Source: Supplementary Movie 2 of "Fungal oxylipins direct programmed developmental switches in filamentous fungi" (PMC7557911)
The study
The authors ask whether oxylipins, oxygenated fatty acids that fungi make themselves, act as signals in the growth and development of filamentous fungi. One of them, 5,8-diHODE, is made by the enzyme PpoA in the mould Aspergillus fumigatus. They add purified oxylipin to cultures and film individual hyphae in small microfluidic wells.

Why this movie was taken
It is the treated half of a pair; Supplementary Movie 1 shows the same strain with ethanol, the solvent, only. Here wild-type A. fumigatus strain Af293, already germinated, grows in glucose minimal medium (GMM) containing 5 µg/mL 5,8-diHODE at 37 °C. Single panel, greyscale phase contrast, 20x objective; there is no fluorescent marker. The movie covers 15 to 20 h after inoculation; the printed clock runs from 0.012 to 5.016 hours. The methods give one image every 15 min, but the exact interval in this file is unsure. Scale bar 50 µm.

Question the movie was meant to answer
How do the growth and shape of a young hypha change over about five hours in the presence of 5,8-diHODE?

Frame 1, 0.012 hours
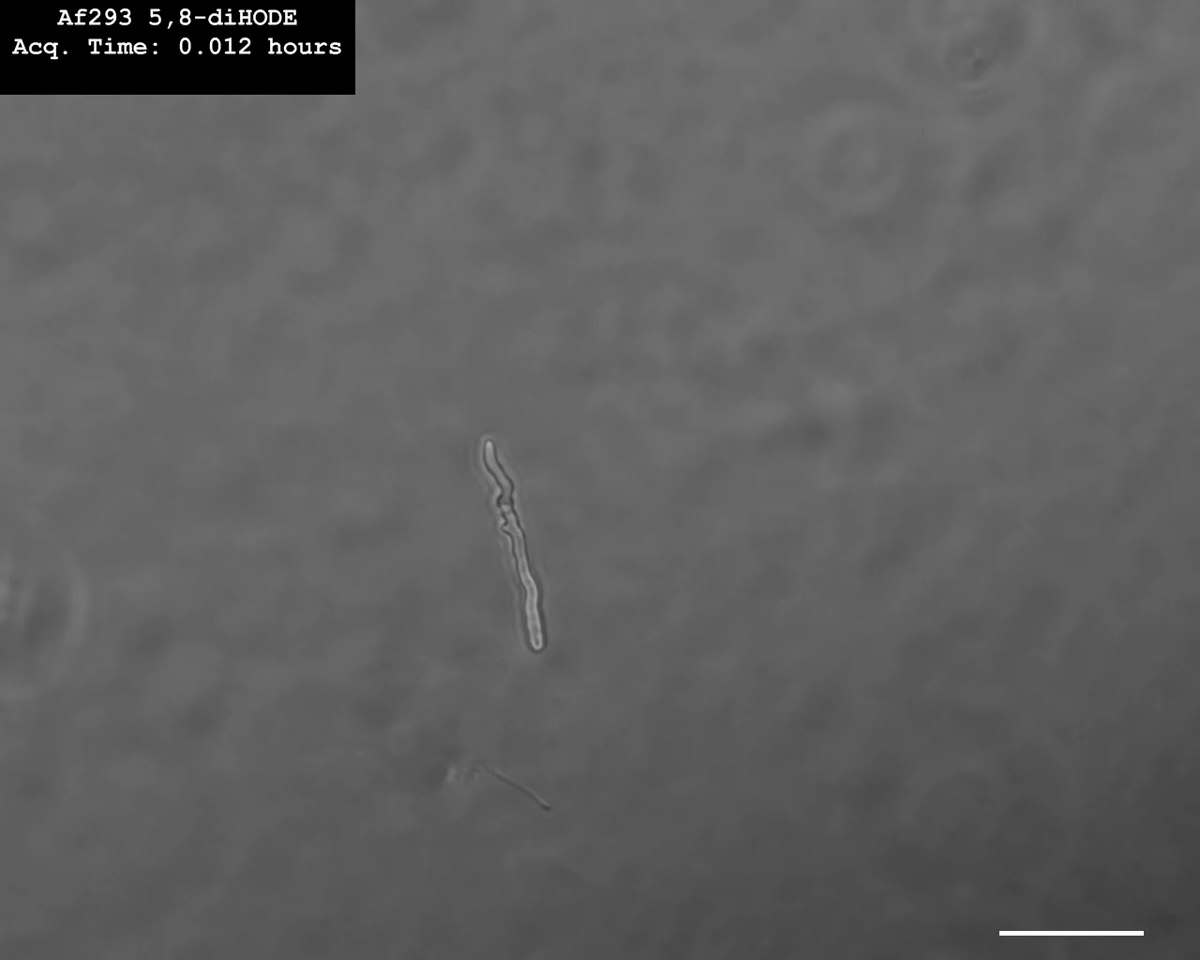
This is a young hypha of *Aspergillus fumigatus*, a walled, multinucleate tube that elongates only at its tips. In filamentous fungi generally, microtubules and actin deliver secretory vesicles to the apex, where they add membrane and enzymes that build chitin and glucan. Turgor stretches this soft new wall, which stiffens behind the tip and fixes the tube's width. Septa later divide the tube into compartments, and a new branch requires a fresh polarity site to be set up in an already rigid side wall. The experiment asks whether 5,8-diHODE, the fungus's own PpoA product, shifts this programme: how fast tips extend, how straight they stay, and where and when branches form.

At the start the hypha is about 75 µm long and a few micrometres wide, with two smooth, rounded ends and no clear lateral branch. A crooked, knobbly stretch about a third of the way along may mark where the conidium germinated in opposite directions, but no round spore body stands out there, as it does in the ethanol-treated partner. Its two small bumps could equally be incipient outgrowths. The walls look intact, but one frame cannot show whether either tip is growing, and phase contrast does not resolve the vesicle supply or nuclei.

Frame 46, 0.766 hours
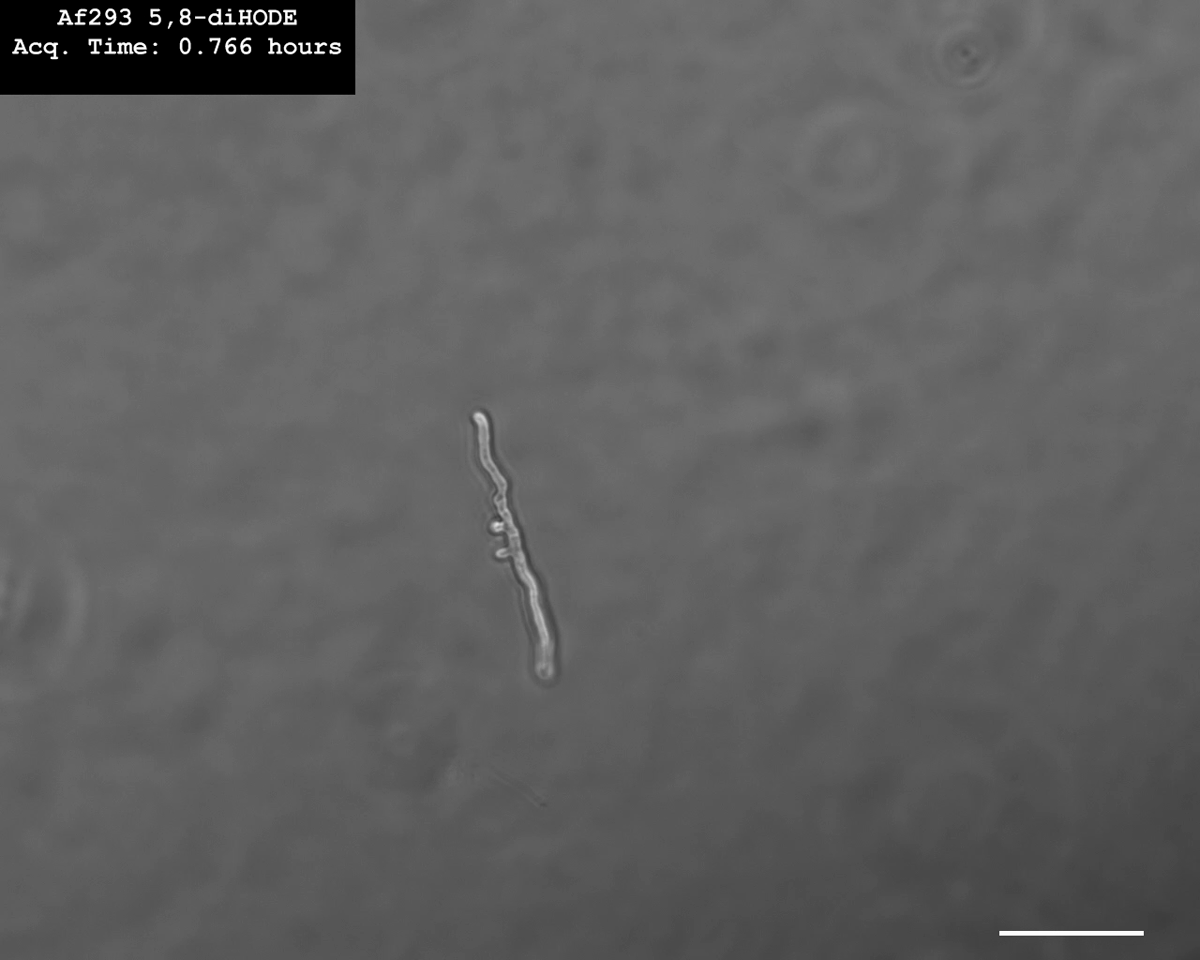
The hypha is now extending at both ends while setting up new growth sites in its older middle, so it is polarising at several places at once. It has lengthened from about 75 to 95 µm, each tip adding roughly 10 µm (about 13 µm/h). The tube between them keeps its bends, as expected if new wall is laid down only at the apices.

Two stubby outgrowths, about 10 µm apart, now project from the same flank of the crooked region. The first stands out by 0.266 hours, where a small bump already lay; the second emerges by 0.516 hours and lengthens by 0.766. They are probably young lateral branches, which would favour incipient outgrowth over spore wall for that bump, though a focus shift sharpened it too. Branching probably begins with local polarity proteins and wall softening. Because both tips kept advancing, tip arrest did not trigger it. Whether 5,8-diHODE did needs the ethanol control.

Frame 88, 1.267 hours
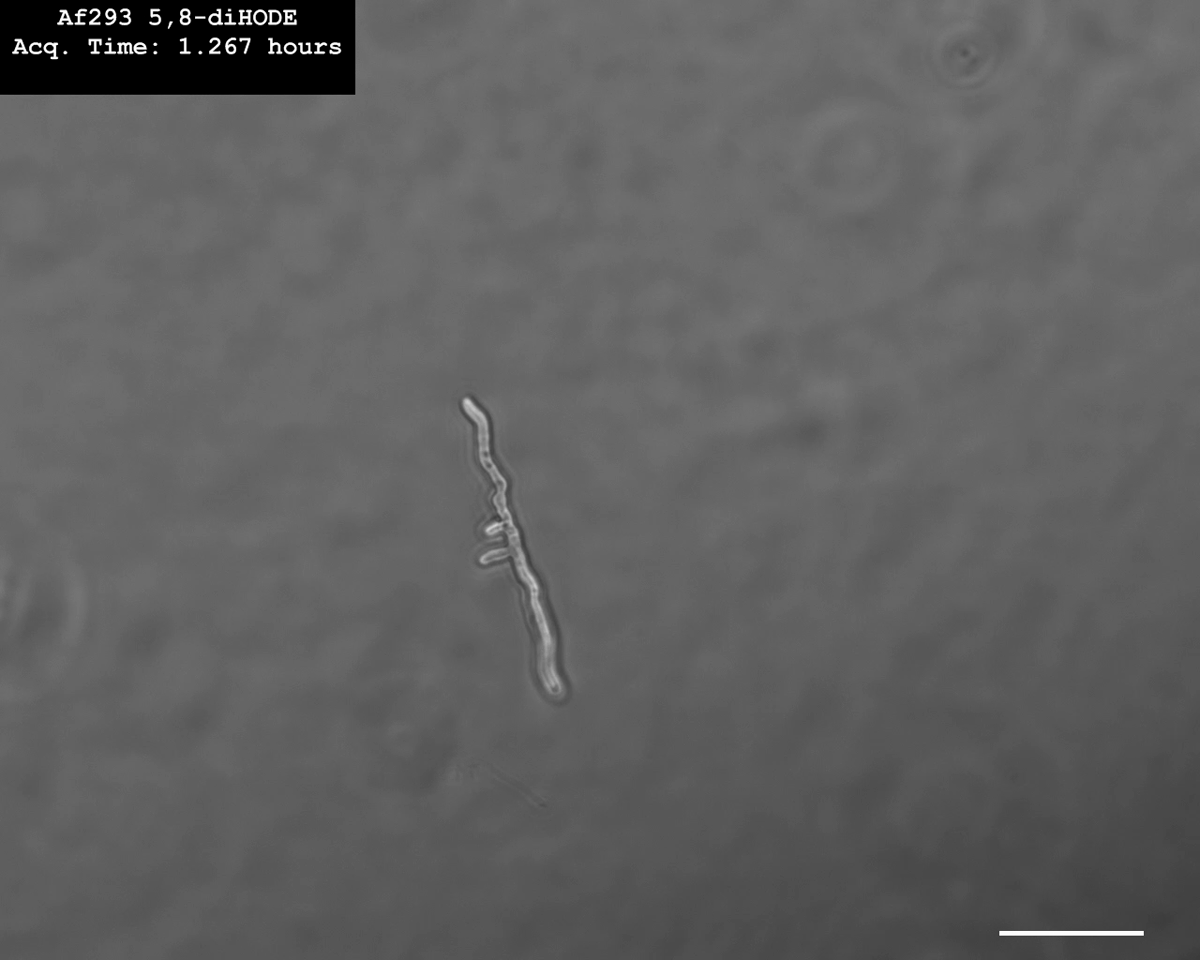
The two outgrowths are now extending as lateral branches, so the hypha is feeding four growing apices at once. Both have become narrow, round-ended tubes, nearly perpendicular to the parent and still about 10 µm apart at their bases, which strengthens the branch reading. The later one has overtaken the first: it roughly doubled to about 11 µm, while the older one gained only about 2 µm. Probably the younger apex recruits more secretory vesicles, though the older branch could be foreshortened by growing out of the focal plane.

The main tips have not slowed detectably, each adding about 7 µm in half an hour (13–15 µm/h), so branching has not visibly drained their supply. The tip of the shorter arm now veers off its earlier line, while the tube behind keeps its shape. This suggests its polarity site, probably the Spitzenkörper that focuses vesicle delivery, shifted sideways. Such steering also occurs in untreated hyphae, so it cannot yet be attributed to 5,8-diHODE.

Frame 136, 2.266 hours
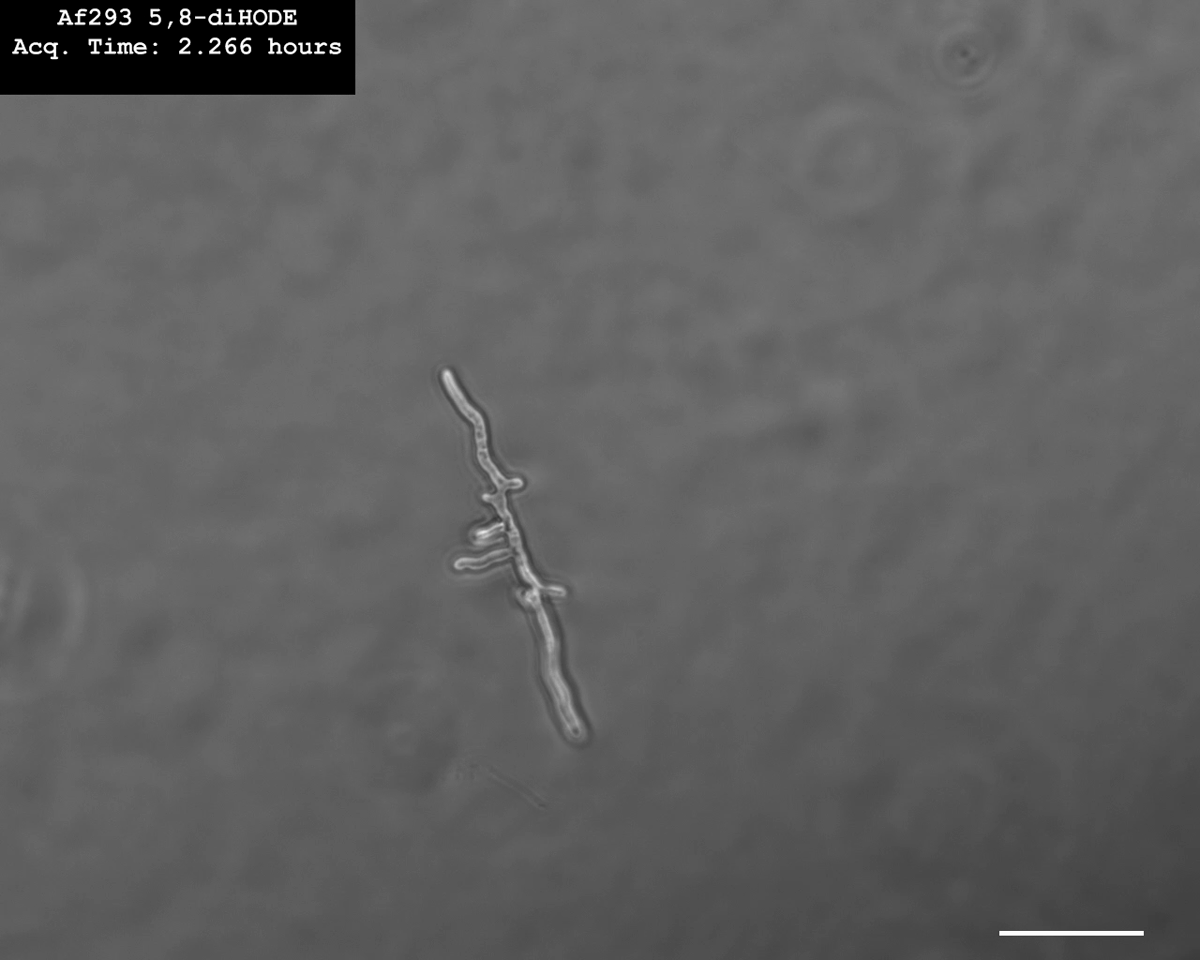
The hypha is now setting up several new growth sites while its existing apices keep growing, so branching has become a repeated programme. Four more outgrowths have emerged, mostly between 1.5 and 1.8 hours, bringing the likely apices to eight. They form two roughly opposed pairs, one at the old bend in the shorter arm and one in the longer arm. The outgrowth of each pair facing away from the first two branches has become a round-ended tube about 7–9 µm long; its partner is still a short stub, and the shorter arm's stub grows from a knob present since the start.

All arose roughly 40–46 µm behind the main tips, in wall that had stopped extending, so polarity proteins have probably re-formed there and directed local wall softening. Pairing could reflect nearby septa, which are not resolved here.

The main tips still advance at about 12 and 16 µm/h, so branching has not arrested them. The longer older branch reaches about 20 µm; its neighbour lags, possibly because it tilts out of focus. The ethanol-treated partner at this time, about 118 µm long against 141, has one clear branch tube and only low bumps. Denser branching under 5,8-diHODE fits that contrast, but it rests on one hypha each.

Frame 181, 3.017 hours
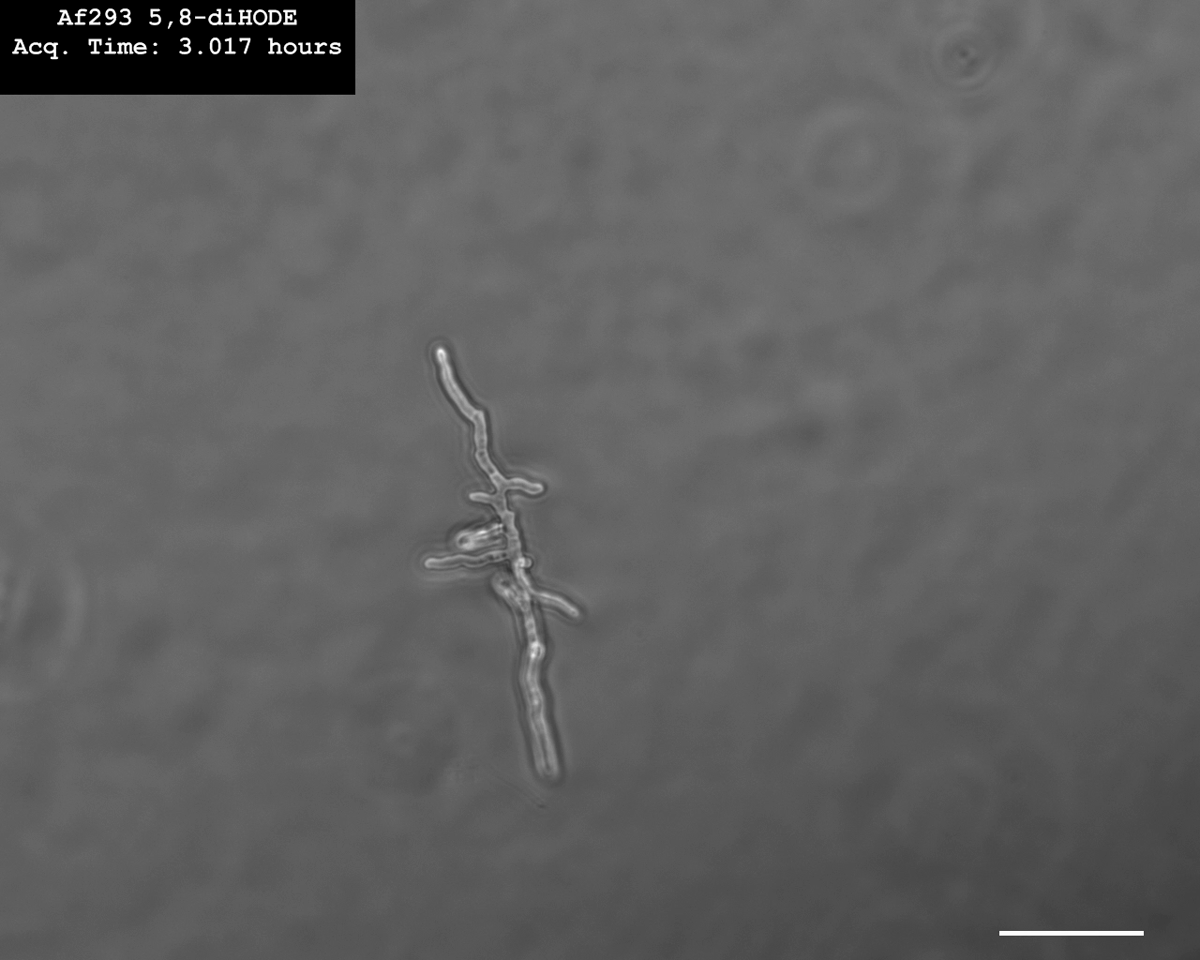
The hypha is now turning its established outgrowths into elongating branches and probably starting further ones, so the several new polarity sites are sustained. All four stubs of the paired sets have lengthened; the two outer branches roughly doubled to 16–18 µm, and the longest older branch reaches about 30 µm. A small round bump has appeared opposite that branch, and a bright spot at a kink about 45 µm behind the longer arm's tip could be another outgrowth rising toward the viewer.

The main tips still add roughly 11 and 15 µm/h, so they are not arrested, but they are not speeding up. In the ethanol-treated partner the two tips together now add about 50 µm/h, roughly twice as much, from fewer apices. New wall here is therefore probably being shared among more growth sites.

The longer arm has also swung about 10° toward the side of the first branches, carrying the branch pair at its base round with it. Because mature wall moved, this is passive bending or twisting rather than tip steering. Contact with the well or between branches could lever it, but crowding is not required, since an arm of the ethanol-treated hypha also swings when it has a single short branch.

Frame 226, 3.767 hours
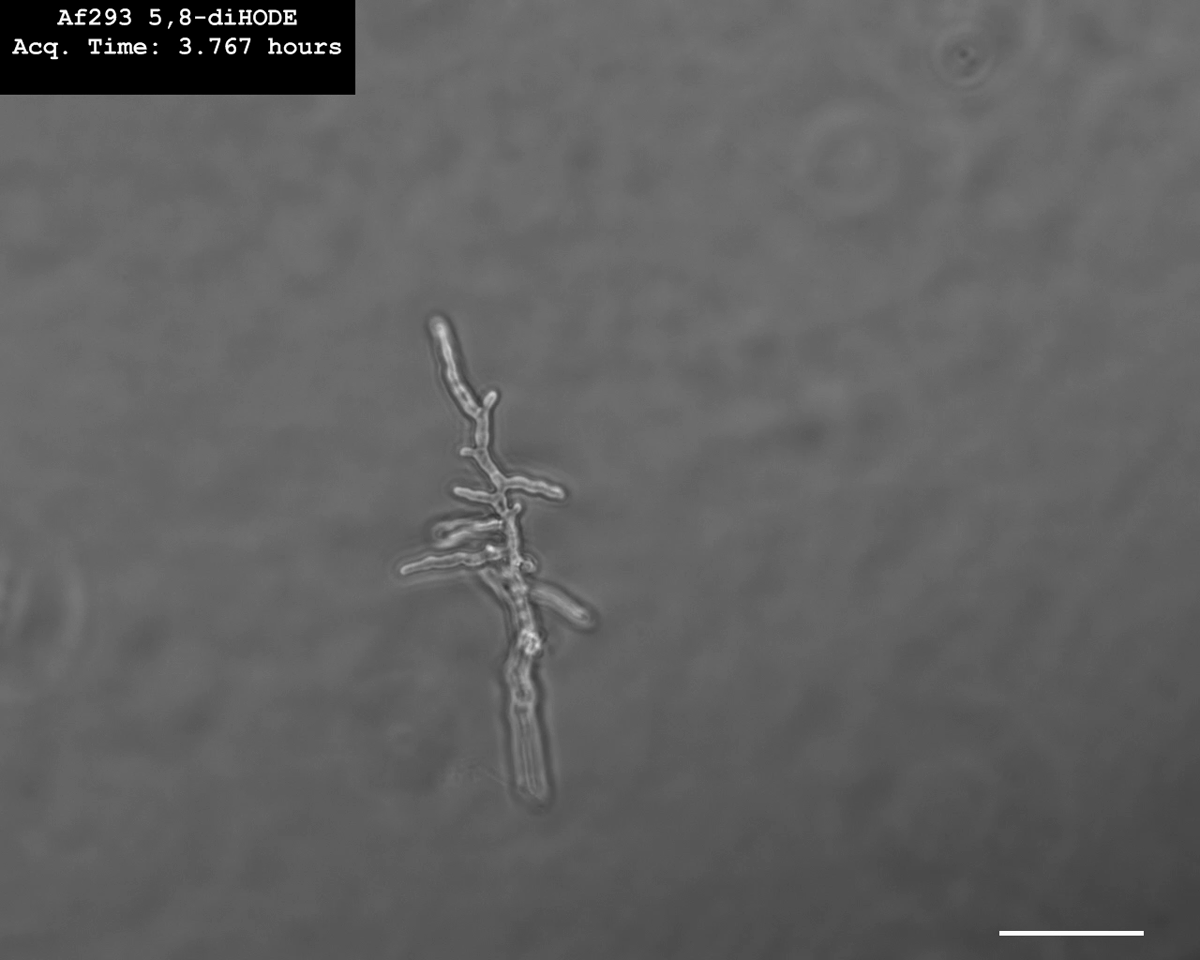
The hypha is now spreading branch formation outward along the shorter arm, so new polarity sites are being set up closer to a tip that is still growing. A bud appears at that arm's kink by 3.266 hours, only about 30 µm behind the apex rather than 40–46 µm, and reaches roughly 7 µm. A shorter stub follows on the opposite flank nearer the middle of the hypha, and another small one rises near the old branch pair. This weak apical dominance could reflect polarity proteins assembling more readily away from the apex.

The shorter arm's tip still adds about 10 µm (14 µm/h), and the longest older branch reaches about 37 µm, so growth remains shared without tip arrest. That sharing has a likely cost: the main axis lengthens at only about 23 µm/h, while the ethanol-treated partner's has accelerated to about 55 µm/h. The bump opposite the longest branch has lengthened slightly, and the longer arm's bright kink has become a knob, both favouring further outgrowths. The longer arm looks broader mainly because it has left the focal plane, which makes swelling doubtful and its growth rate uncertain.

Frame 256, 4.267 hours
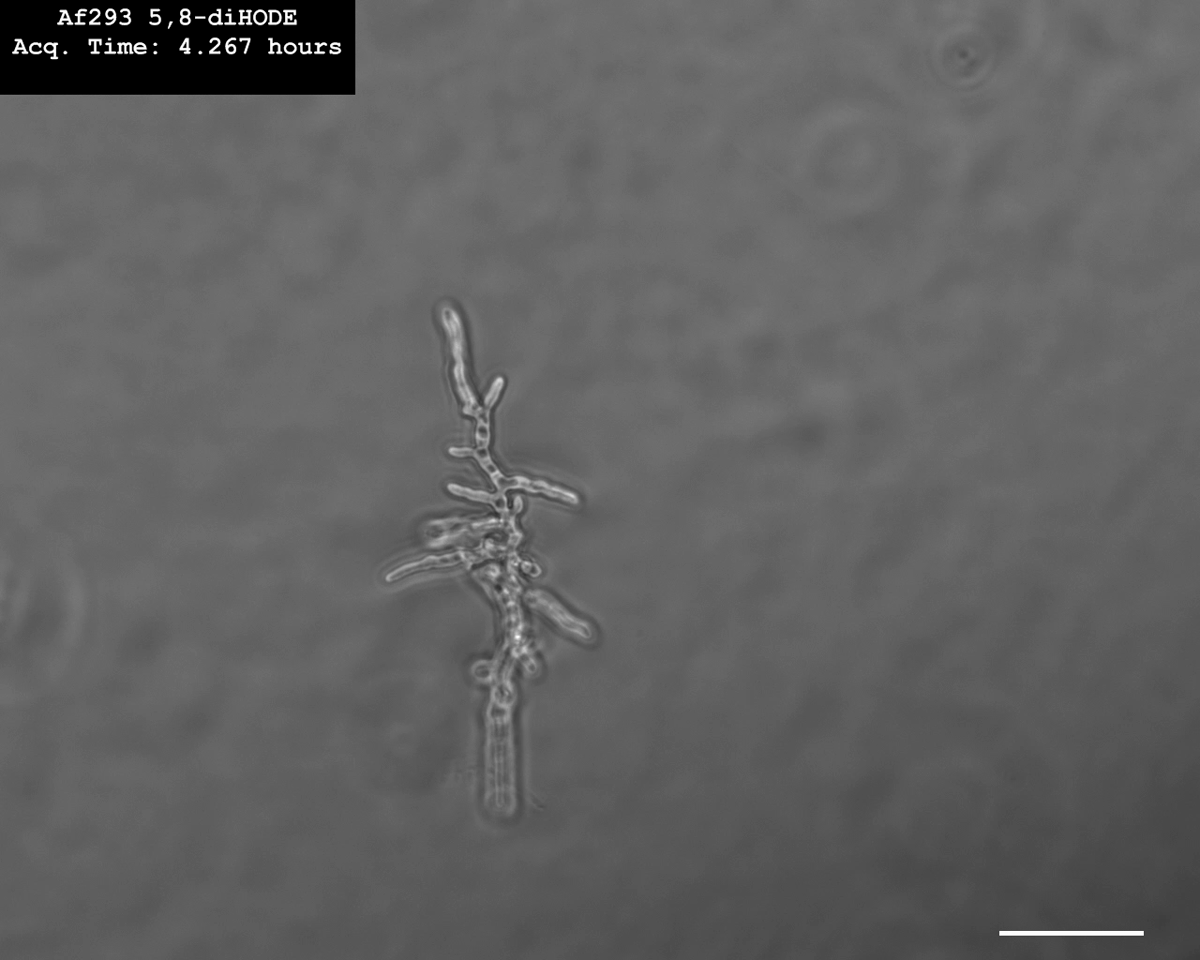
The hypha is now enlarging its newest branches while its main tips appear to extend more slowly. The kink branch lengthens from about 7 to 12 µm and the stub nearer the middle from about 5 to 10 µm, while the longest older branch adds about 6 µm (13 µm/h). The shorter arm's segment beyond the kink gains only about 4 µm as it swings, and the longer arm gains about as little. That hints at slowing of the main apices, but both blurred tips may be tilting away.

Round, dark bodies, probably vacuoles, stand out along the shorter arm between its kink and the outer branch pair. Smaller ones have come and go since 0.266 hours, and better focus could sharpen them, so a new phase of vacuole filling is not established. In filamentous fungi generally, subapical vacuoles take up volume while cytoplasm moves toward growing apices; similar bodies in the ethanol-treated hypha argue against an oxylipin effect.

The longer arm's knob resolves into a projecting outgrowth, and a rounded one appears opposite by 4.017 hours, probably another opposed pair. Its ring shape suggests a tube seen end-on rather than swelling. The arm beyond swings further toward the first branches' side, again passive bending of mature wall.

